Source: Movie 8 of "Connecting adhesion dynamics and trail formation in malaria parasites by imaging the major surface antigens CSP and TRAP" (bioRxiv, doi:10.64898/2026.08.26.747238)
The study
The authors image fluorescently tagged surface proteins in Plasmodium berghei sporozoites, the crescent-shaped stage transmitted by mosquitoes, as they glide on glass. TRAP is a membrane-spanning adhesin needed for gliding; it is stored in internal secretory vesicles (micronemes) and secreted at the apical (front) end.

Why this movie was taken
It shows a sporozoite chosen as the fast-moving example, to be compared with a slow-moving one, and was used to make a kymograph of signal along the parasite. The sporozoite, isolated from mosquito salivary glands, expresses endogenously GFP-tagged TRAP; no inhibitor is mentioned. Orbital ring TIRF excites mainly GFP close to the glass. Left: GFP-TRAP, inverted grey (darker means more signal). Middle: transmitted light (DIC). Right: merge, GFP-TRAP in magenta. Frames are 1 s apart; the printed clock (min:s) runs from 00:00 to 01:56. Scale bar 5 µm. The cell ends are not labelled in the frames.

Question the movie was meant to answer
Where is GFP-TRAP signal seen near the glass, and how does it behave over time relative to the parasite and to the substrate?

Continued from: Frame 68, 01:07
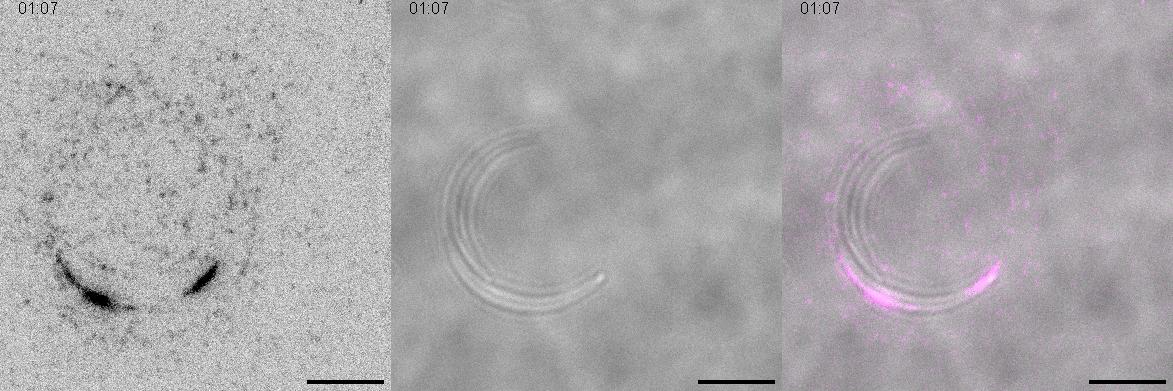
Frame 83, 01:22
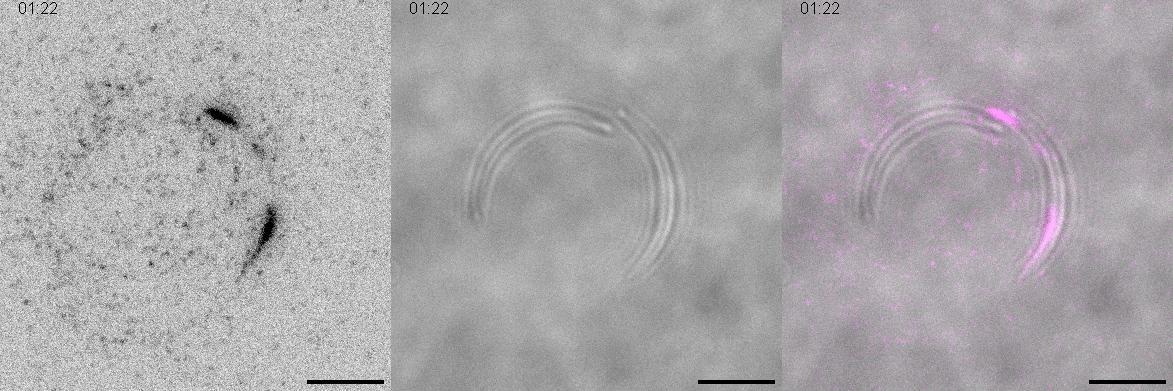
The sporozoite covers about one and a third laps at an average near 3.5 µm/s, in bursts: little over 2 µm/s from 01:08 to 01:10, roughly 6 µm/s to 01:12, then only about 1–2.5 µm/s from 01:17 to 01:20. The last slowdown begins as its apex reaches the tail of the neighbour, which it has nearly lapped, so contact may contribute. Both TRAP zones advance through fast and slow phases. In the slow phase, ground under the apex at 01:17 is nearly blank until 01:20, before the rear patch arrives, again favouring travelling zones over one persistent glass-bound patch.

The footprint keeps changing: nearly continuous TRAP at 01:12, beaded at 01:14, two compact patches at 01:17, and almost only the apical one at 01:19. The transmitted-light body brightens at 01:09–01:10 and 01:18–01:19, just when middle and rear signal is weakest, independent support for the body lifting there. The rear regains density by 01:22, while a bead left beneath the beaded middle at 01:14 persists to 01:20, another sparse deposit.

The neighbour glides at about 2.5 µm/s and edges ahead again, but by 01:22 the first is back at its tail. Its sustained gliding implies substrate contact, so low GFP-TRAP seems likelier than a height above the TIRF field.

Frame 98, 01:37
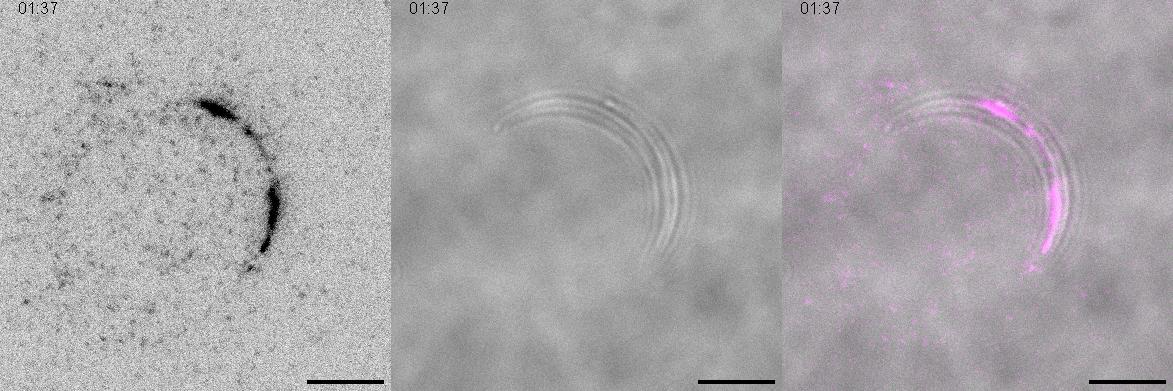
The sporozoite makes just over one lap in 15 s, averaging about 3 µm/s, with its TRAP zones 7.5–9 µm apart. Its apex overlaps the neighbour's tail at 01:23–01:24; it then crawls at only 1–1.2 µm/s from 01:25 to 01:28 before lurching nearly 6 µm into 01:30. Contact may have slowed it, though the neighbour's tail has cleared the apex during most of the crawl, and it stalled at 00:17 without any neighbour touching. A slow phase ending in a jump resembles adhesions yielding; in traction studies, drops in peak force precede speed peaks (PMC12884444). Yet ground beneath the apex at 01:24 keeps only puncta at 01:27, so unlike the earlier stall this one leaves no clear deposit.

The strength of the zones alternates: the rear is weak at 01:27, denser at 01:32, thin again at 01:34 and long and dense by 01:37, when a thin line joins the zones. Tilting probably contributes, with secretion and rearward flow possible. A faint streak where the rear's tail lay at 01:22 remains at 01:30, another sparse deposit.

The neighbour pulls away during the slowdown, then slows to 1–2 µm/s; by 01:37 the first overlaps it without visibly stalling.

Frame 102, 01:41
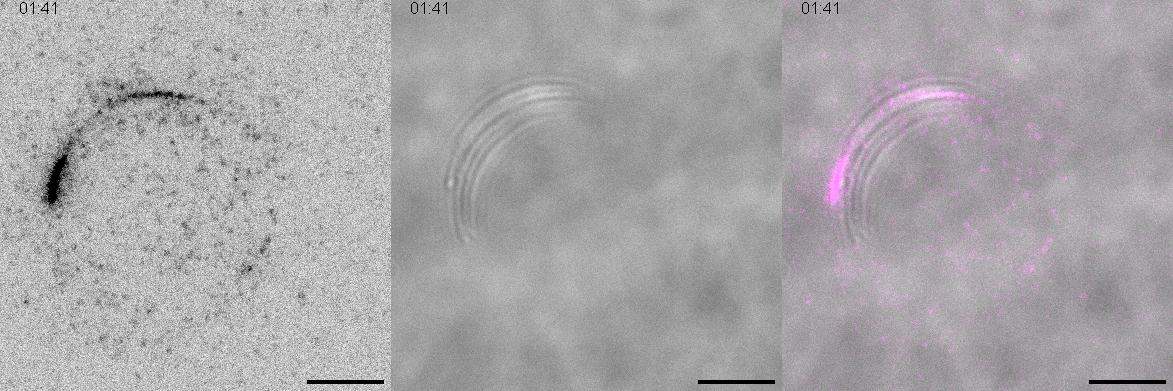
The sporozoite draws alongside its neighbour, then slows, with its two TRAP zones still coupled. The apical pool advances about 3.5–4 µm/s until 01:40, then roughly 2 µm into 01:41; the rear patch does much the same, about 8 µm behind. Ground under the apex at 01:38 holds only a faint line at 01:39 before the rear arrives, again fitting zones that travel with the cell.

The balance of TRAP swings back to the apex. The rear is long and dense until 01:39 but thin and beaded by 01:41, while the pool is weak at 01:39 and dense from 01:40. So quick a swap probably reflects tilting, perhaps with fresh secretion. Shedding explains little: a small bead left under the tail at 01:37 stays put, and the arc behind is otherwise nearly clean.

The neighbour keeps about 2 µm/s, its lead shrinking from 7 to about 4 µm. The first cell ends near that speed, so drag is possible, but it has slowed without contact before.

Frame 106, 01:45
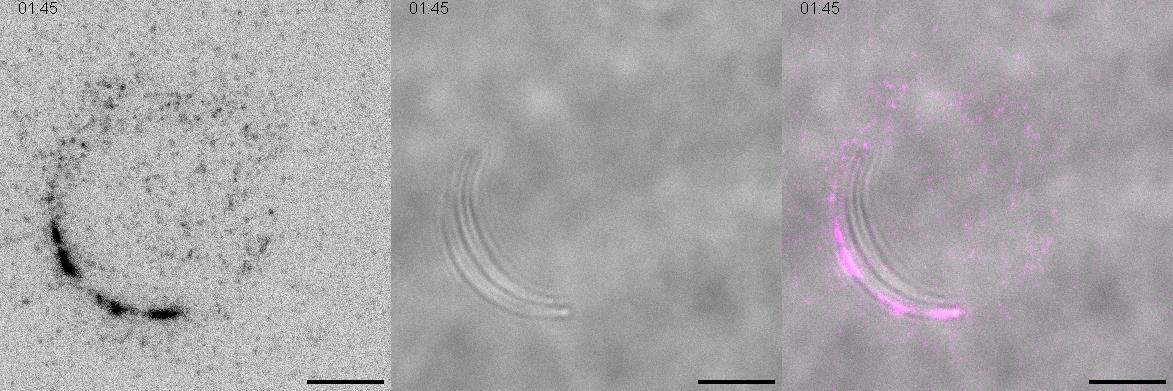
The sporozoite draws level with its neighbour while its TRAP zones reorganise but still move together. The apical pool advances about 4 µm/s until 01:43, drops below 2 µm/s into 01:44, then recovers to nearly 3 µm/s. From 01:43 the pool sits at the foremost transmitted-light tip, so the neighbour no longer leads. Recovery with the bodies still close weakens my drag idea.

The thin rear signal of 01:41 becomes a nearly continuous beaded line at 01:42, then a compact patch 7.5–8 µm behind the pool. The body probably flattened against the glass and then lifted in the middle. The rear patch shares the slowdown and recovery, as a zone carried by the cell should.

A third patch appears about 3 µm behind the apex at 01:44 and 01:45. Its latest site matches the pool's position 1 s earlier, as anchored TRAP would, but its previous site has faded, so another short-lived travelling contact is likelier. Only faint puncta mark the vacated arc, so shedding remains sparse.

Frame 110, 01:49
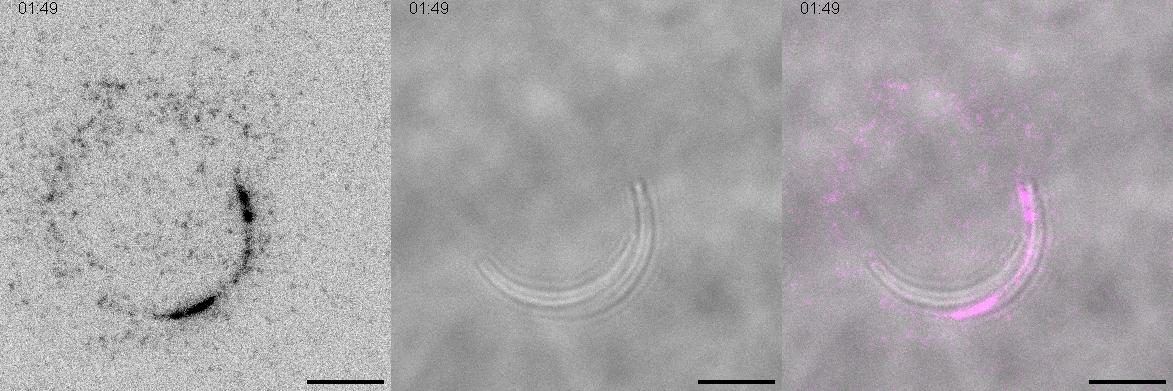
The sporozoite glides at a steadier, slightly slower pace and pulls ahead of its neighbour. Its apical TRAP pool covers about 10 µm in 4 s, 2.3–3 µm per second, and the rear patch advances a little over 2 µm per second, 7.5–8 µm behind. The combined transmitted-light outline lengthens behind the TRAP-rich cell, and its trailing end, presumably the neighbour's, advances only about 7–8 µm. Overtaking without a clear stall further weakens the drag idea.

Ground under the apex at 01:45 is nearly faint by 01:46 and 01:47, then covered by the rear patch at 01:48. The delay is now nearer 3 s, as expected at lower speed for zones carried by the cell. A bead rides about 2 µm behind the pool until 01:48, each site fading as the cell moves on; brief anchoring with rapid turnover remains possible.

The rear patch is longest at 01:47–01:48, probably from firmer contact or rearward TRAP flow. It leaves only a weak punctum near its 01:48 tail, so shedding stays slight.

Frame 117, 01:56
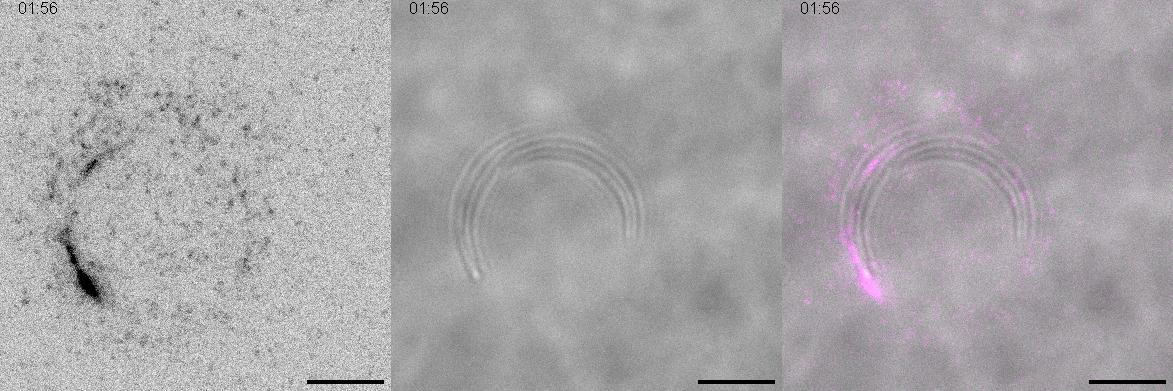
The sporozoite speeds up and outruns its neighbour, and its two TRAP zones stay coupled to the end. The apical pool advances about 20 µm in 7 s, slowly at first (roughly 2 µm/s until 01:51), then mostly at 3–3.7 µm/s. The rear patch keeps about 7–8 µm behind. The combined transmitted-light outline now spans over half a circle, its trailing end moving nearer 2 µm/s.

The balance of TRAP swings forward: the rear is long and dense at 01:51–01:52 but thin by 01:55, while the apex becomes compact and dense. Tilting probably contributes, with apical secretion possible. Ground under the apex at 01:54 is almost blank at 01:55, then holds the rear patch at 01:56, again favouring zones that travel with the cell. The beaded middle at 01:51 still allows brief anchoring.

A faint streak beneath the tail at 01:52 persists to 01:56. Overall, most visible TRAP travels with the parasite, in contacts of changing strength, in internal stores near the membrane, or both. Only a small fraction stays on the glass, most clearly where the cell paused at 00:17–00:18.

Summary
A sporozoite glides by secreting TRAP at its apical end, gripping the substrate through it, and driving it rearward with a submembrane actin-myosin motor; cleavage then releases the adhesin. That mechanism is known from other work. Here the cell glided in circles with its dense GFP-TRAP pool leading, averaging about 3.4 µm/s but ranging from about 1 (00:17–00:18, 01:25–01:28) to roughly 6 µm/s (01:10–01:12). A second TRAP-rich zone followed about 7–9 µm behind through fast and slow phases. The middle changed from nearly continuous signal (00:44, 01:12) to almost blank (01:07, 01:17), probably as the body settled and lifted. Deposits that stayed on the glass appeared by 00:07, extending an older one, and at the 00:17–00:18 pause; later ones were mostly sparse puncta and faint streaks. Two other sporozoites showed no distinguishable TRAP signal. One circled at the edge of the field until 00:28. Another drifted in above the glass, settled and began gliding at 00:34–00:36, joined the circle by 00:40, led by 00:53, was overtaken by 01:03, and was passed again near 01:43–01:49.

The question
The movie answers partly. Location is clear: GFP-TRAP near the glass concentrates at the leading apical end and in a rear zone, with a variable middle (00:31, 00:53, 01:22, 01:56). Relative to the parasite, both zones travel forward at a fairly constant spacing. They may be moving contacts, but TRAP is stored in micronemes that spare the nuclear region (PMC12583564), so internal stores close to the glass could give the same pattern. Relative to the substrate, most sites under the apex fade within 1 s, before the rear arrives (01:17–01:20, 01:54–01:56). At least one site behaved as anchored TRAP should: where the cell paused at 00:17–00:18, signal stayed in place under the middle and rear and was left as a deposit. The 00:03–00:07 patch probably did the same. Other molecules could still anchor and turn over unseen; 1 s sampling and TIRF's sensitivity to height cannot settle that.

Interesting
1. GFP-TRAP strength swings within seconds (rear-heavy at 00:59 and 01:39, apex-heavy at 01:03 and 01:41). The ends do not simply trade signal: a strong apex tends to be followed 2–3 s later by a strong rear, about when the rear reaches the same ground. Glass-linked TRAP or local height could do this, though signal also depends partly on place in the field. Transmitted-light brightening during weak middle and rear signal (01:18–01:19) supports lifting. A uniform membrane marker, or interference-based height mapping, would separate height from amount.

2. The neighbour glides without distinguishable GFP-TRAP signal, in focus and on the same track, so weak illumination is unlikely. It may carry little tagged TRAP or hold it away from the glass. Widefield GFP imaging, then TRAP staining with and without permeabilisation, would test this.

3. Speed varies severalfold, with stalls ending in jumps (00:18–00:19, 01:29–01:30). Adhesions that hold and then yield would fit, but two slow phases also began as the apex met the neighbour's tail (01:17, 01:23–01:24), so the cause is a guess. Faster imaging with traction measurements, and sparse cultures without neighbours, could test it.

